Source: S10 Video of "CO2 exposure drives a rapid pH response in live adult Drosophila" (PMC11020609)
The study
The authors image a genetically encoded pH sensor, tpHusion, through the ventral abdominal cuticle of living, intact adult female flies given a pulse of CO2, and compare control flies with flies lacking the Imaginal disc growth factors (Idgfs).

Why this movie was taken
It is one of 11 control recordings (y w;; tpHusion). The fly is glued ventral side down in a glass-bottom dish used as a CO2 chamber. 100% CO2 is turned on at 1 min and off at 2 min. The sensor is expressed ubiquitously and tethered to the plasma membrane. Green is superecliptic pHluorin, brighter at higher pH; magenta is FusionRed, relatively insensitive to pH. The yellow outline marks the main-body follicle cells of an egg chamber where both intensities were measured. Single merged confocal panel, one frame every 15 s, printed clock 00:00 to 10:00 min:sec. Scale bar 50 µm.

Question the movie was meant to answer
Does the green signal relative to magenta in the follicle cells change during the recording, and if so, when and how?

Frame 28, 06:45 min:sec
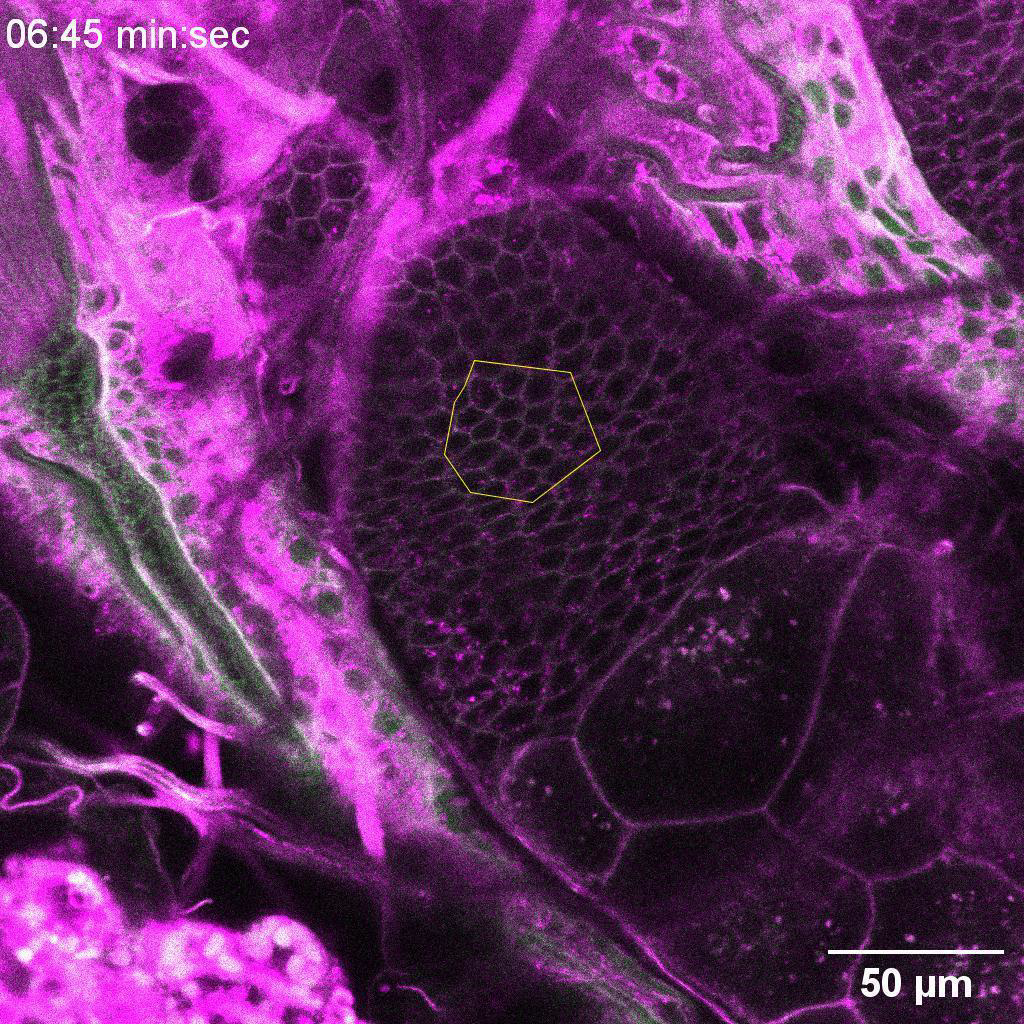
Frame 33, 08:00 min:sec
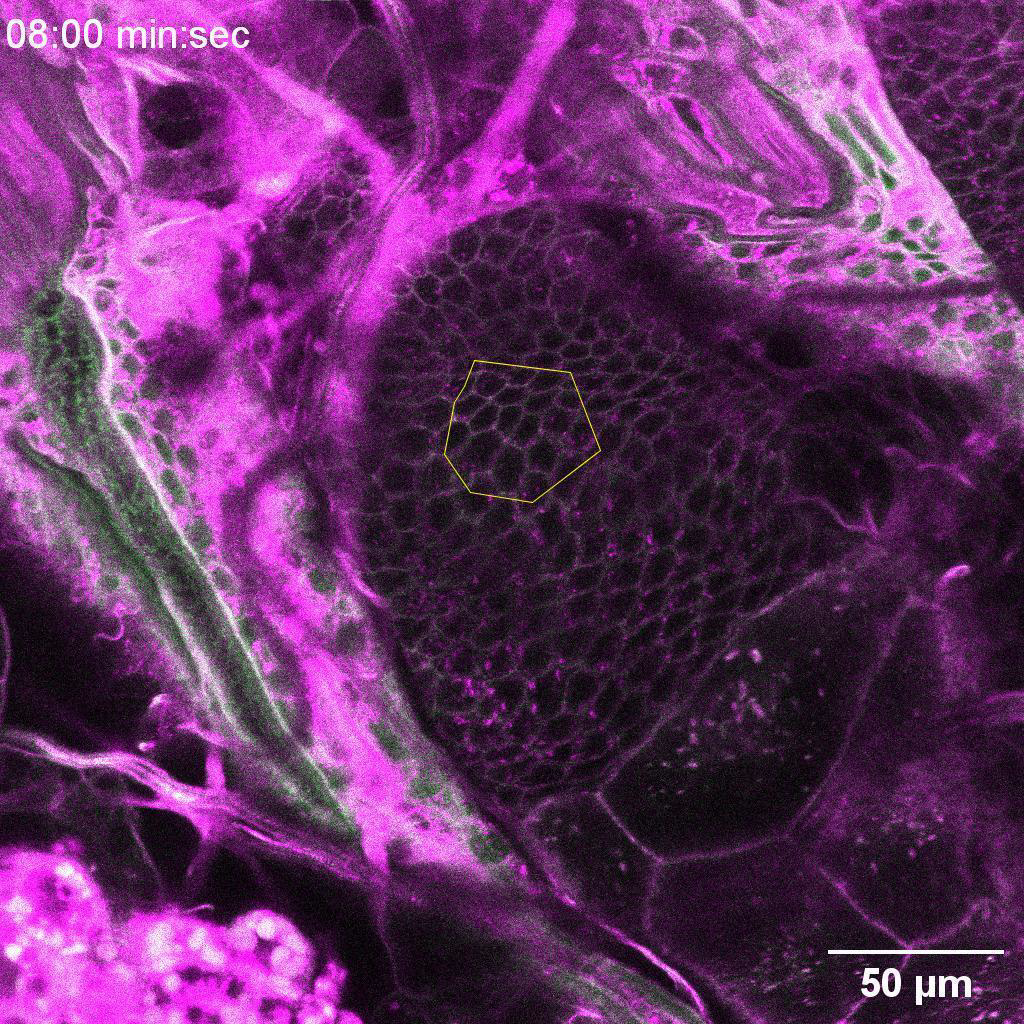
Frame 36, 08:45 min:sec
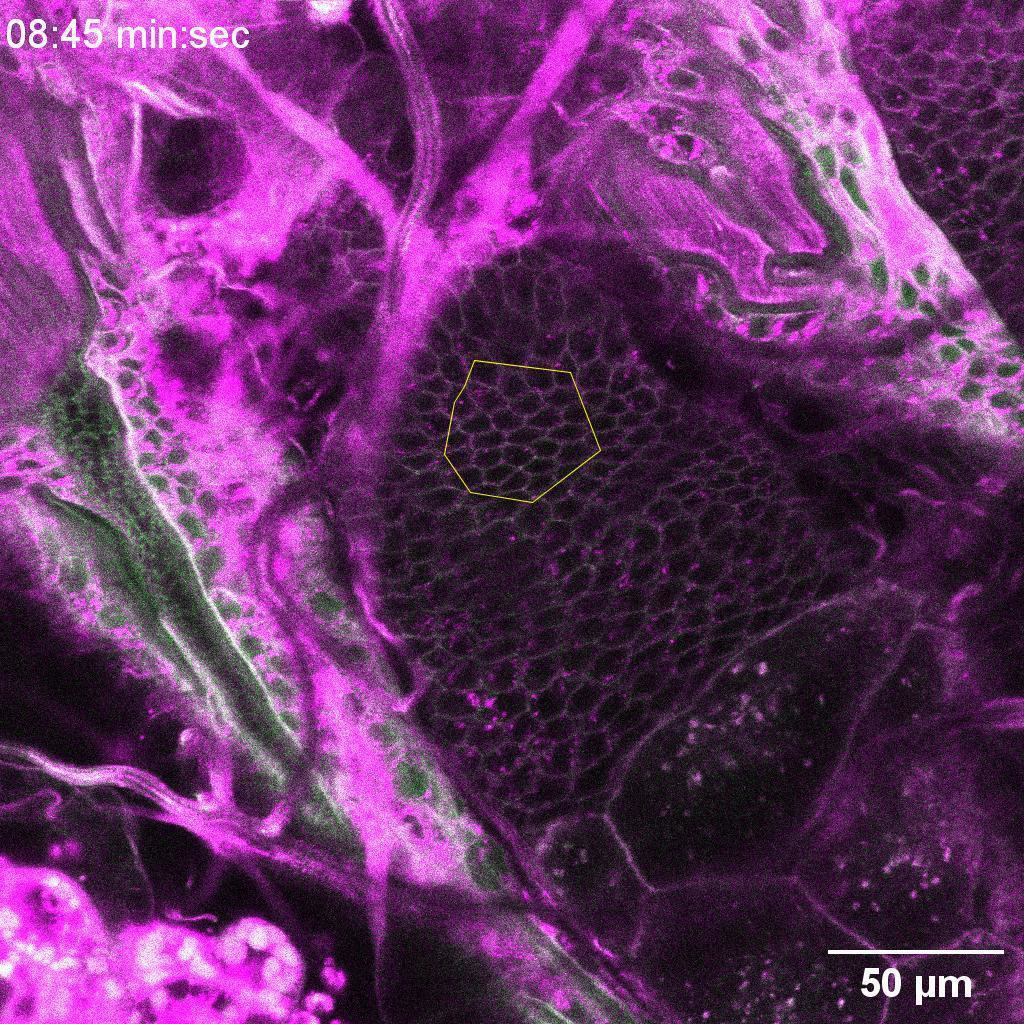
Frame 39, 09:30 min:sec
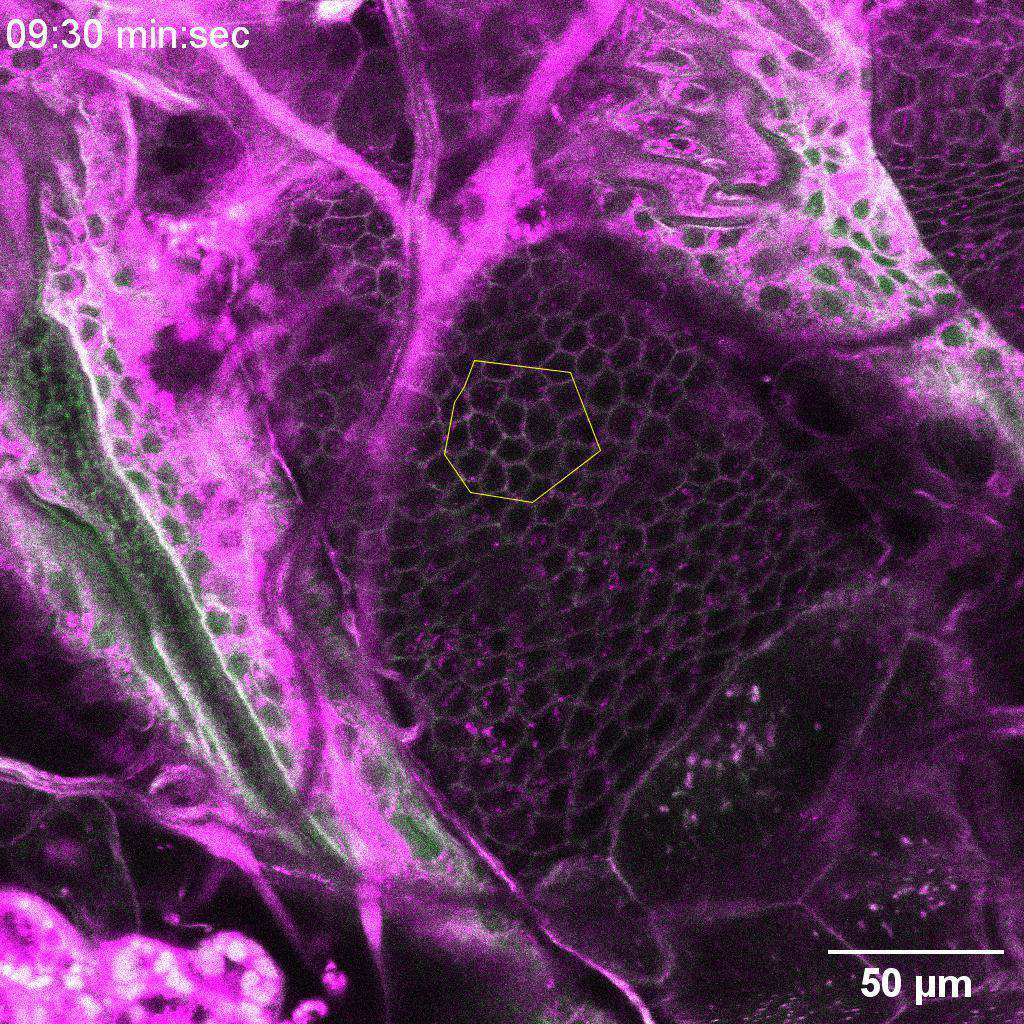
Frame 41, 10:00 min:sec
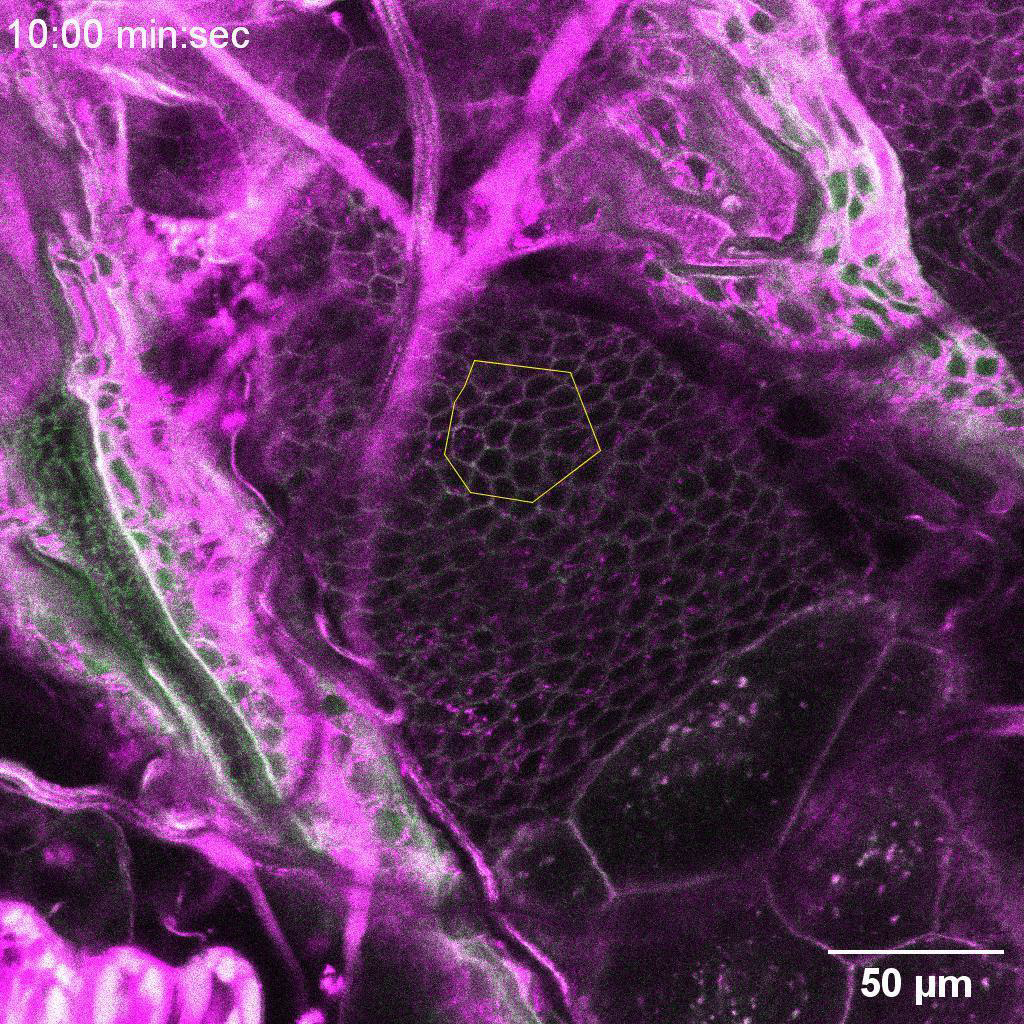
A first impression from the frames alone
No clear alkaline overshoot after CO2 leaves. Seen: the ratio settles at about 0.58-0.63 against 0.59 before CO2, while pHluorin brightness only returns to its starting level. Established: cells that export acid during a CO2 load usually overshoot to alkaline pH once CO2 is removed. Inference: follicle cells may have exported little net acid during the load, so the return could be mostly passive reversal of CO2 hydration plus buffering. Caution: the ratio is at times slightly above baseline. If both fluorophores lost light equally through depth or bleaching, the ratio could conceal a small true overshoot.

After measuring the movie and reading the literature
Recovery after CO2 unfinished; overshoot undecided
After a one-minute CO2 pulse the pH signal in this fly's egg-chamber cells climbs back to about its starting level but is still rising inside the marked region when filming stops, so the movie cannot show whether the cells later overshoot or how they removed the acid.

What would be needed comes first: a recording without CO2, a pH calibration in the fly, the speed at which CO2 leaves the chamber, a longer film, and inhibition of acid exporters. The source has none of these, so neither overshoot nor acid export can be decided here.

What is seen. In this fly the marked follicle cells start at a green-to-magenta ratio of 0.588, fall to 0.241 at 2:00 and end at 0.625-0.633. The first reader's numbers are right, but the signal has not settled: it rises about 3% of baseline per minute over the last three minutes and the last four frames average 1.07. That excess comes from magenta loss, since green is 0.99 and magenta 0.92 of start. It also depends on the region: shifted outlines give 0.96-1.08, and the whole visible epithelium gives about 0.99. 'No clear overshoot by ten minutes' is fair for this fly.

It is not a rule. In the outlines, controls S1, S9 and S6 end at 1.04, 1.24 and 1.27, while control S12 ends at 0.87 and Idgf-null S2 at 1.00. The ratio is still rising in 4 of 5 controls, S12 being the exception.

Whether those higher ends are real alkalinity is open, and my own checks weaken it. Green itself ends above start in the outline in 2 of 5 controls (S9 1.09, S6 1.14), which bleaching cannot cause. But in S9 the wider epithelium ends at ratio 1.02 with green 0.89, and the neighbouring chamber at 0.96. A weakly responding body-wall band in S9 ends at 1.10 simply by losing magenta faster than green. In S6, regions outside the outline end at 1.16-1.30 with green only 0.96-1.01. Magenta loss therefore explains much of the rise; these boxes were static, so movement adds doubt. I put true overshoot at about 25%.

The source already plots this. Its control mean (n = 11) is about 1.20 at ten minutes with a bar of about 1.08-1.32; one control ends clearly below 1. The text times recovery to the first crossing of 1.0, calls it a return to normal, and warns of bleaching after 8-10 minutes and lack of calibration.

The passive-recovery mechanism is untested. A one-minute load leaves little time for export, recovery is unfinished, and CO2 clearance is unknown. Inhibitor work found that blocking exporters acidifies follicle cells in one assay but not significantly in another; it did not measure recovery from CO2. Little is left as new, and interest is low.

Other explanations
(1) Little net acid export, mostly passive washout (first reader). FOR: no visible recovery during the 1-min load; S2 and S12 plateau at or below 1. AGAINST: 3 of 5 controls end at 1.07 or more in the outline, S1 at 1.04, and the cohort mean is above 1; a 1-min load leaves little time for export, so even absence would be weak evidence; slow recovery may also be slow CO2 clearance. Not testable; about 0.15.
(2) True alkaline overshoot in some controls. FOR: green above start in the outline in 2 of 5 controls (S9 1.09, S6 1.14), which bleaching cannot produce; brightest-pixel ratio there 1.17-1.19. AGAINST: outside the outline green is not clearly above start: S9 wider epithelium ratio 1.02, green 0.89; S9 neighbouring chamber ratio 0.96, green 0.83; S6 nurse/stretch region green 0.96; S6 epithelium above the outline green 1.01; S6 neighbour green 1.01. Boxes were static while tissue moves. S12 ends below 1. About 0.25.
(3) Apparent overshoot from magenta loss. FOR: in S9 a peripheral body-wall band that responds weakly to CO2 (minimum 0.86) still ends at ratio 1.10 with magenta 0.74, green 0.82; S6 regions end at ratio 1.16-1.30 with green 0.96-1.01 and magenta 0.78-0.88; authors warn of bleaching after 8-10 min. AGAINST: green above start in the S9 and S6 outlines; whole-field magenta in S10 is 1.06. Contributor 0.8; main cause of the rise 0.5.
(4) Starting pH not at rest: flies chilled 30-60 min before mounting; control mean rises from about 0.95 to 1.0 before CO2. Contributor 0.3.
(5) Movement, depth and different cells in the outline: shown to move the S10 answer between 0.96 and 1.08.

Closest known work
Nearest: PMC11020609 (opened; the source): same recordings and same ratio; its mean ends above baseline and it does not discuss this. Nothing is left as new beyond noting that its 'return to normal' is a crossing, not a plateau, and that the S10 end value depends on the region.
PMC7021318 (passages read): tpHusion calibration in larval wing pouch; FusionRed shows only minor alterations with pH; no CO2 pulse in the passages read.
PMC6588877 (passages read): follicle-cell resting pH; amiloride slightly acidifies and bafilomycin acidifies cytoplasm in one assay, neither significant in the wide-field assay; no CO2 recovery in the passages read.
PMC12066474 (passages read): ex vivo Malpighian tubule, large acidification in CO2/HCO3- followed by rapid recovery; different tissue and load.
PMC7341674, PMC4302609: search results only. Overshoot after CO2 loading is established knowledge recalled from memory; searches found no open paper to test it against.

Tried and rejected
First outline mask failed; replaced by the hull of the persistent outline. S1, S6, S9, S12 outlines were detected per frame, and their detected areas change (S9 falls from about 12,000 to 6,000-9,000 pixels as the drawn outline changes; S6 from 28,000 to 22,000), so pre and post regions are not identical. S2 used a smaller hand-set polygon. My earlier statement that S9's neighbouring chamber confirms the rise was taken from ratio maps and is withdrawn: its box ends at 0.96. Static tiles in S10 (0.71-1.11) rejected as a biological gradient because tissue moves through them. Exponential asymptotes for S10 and S6 rejected as poorly constrained. p values between frames of one movie are not replication. No background subtraction: no clean sensor-free region found.

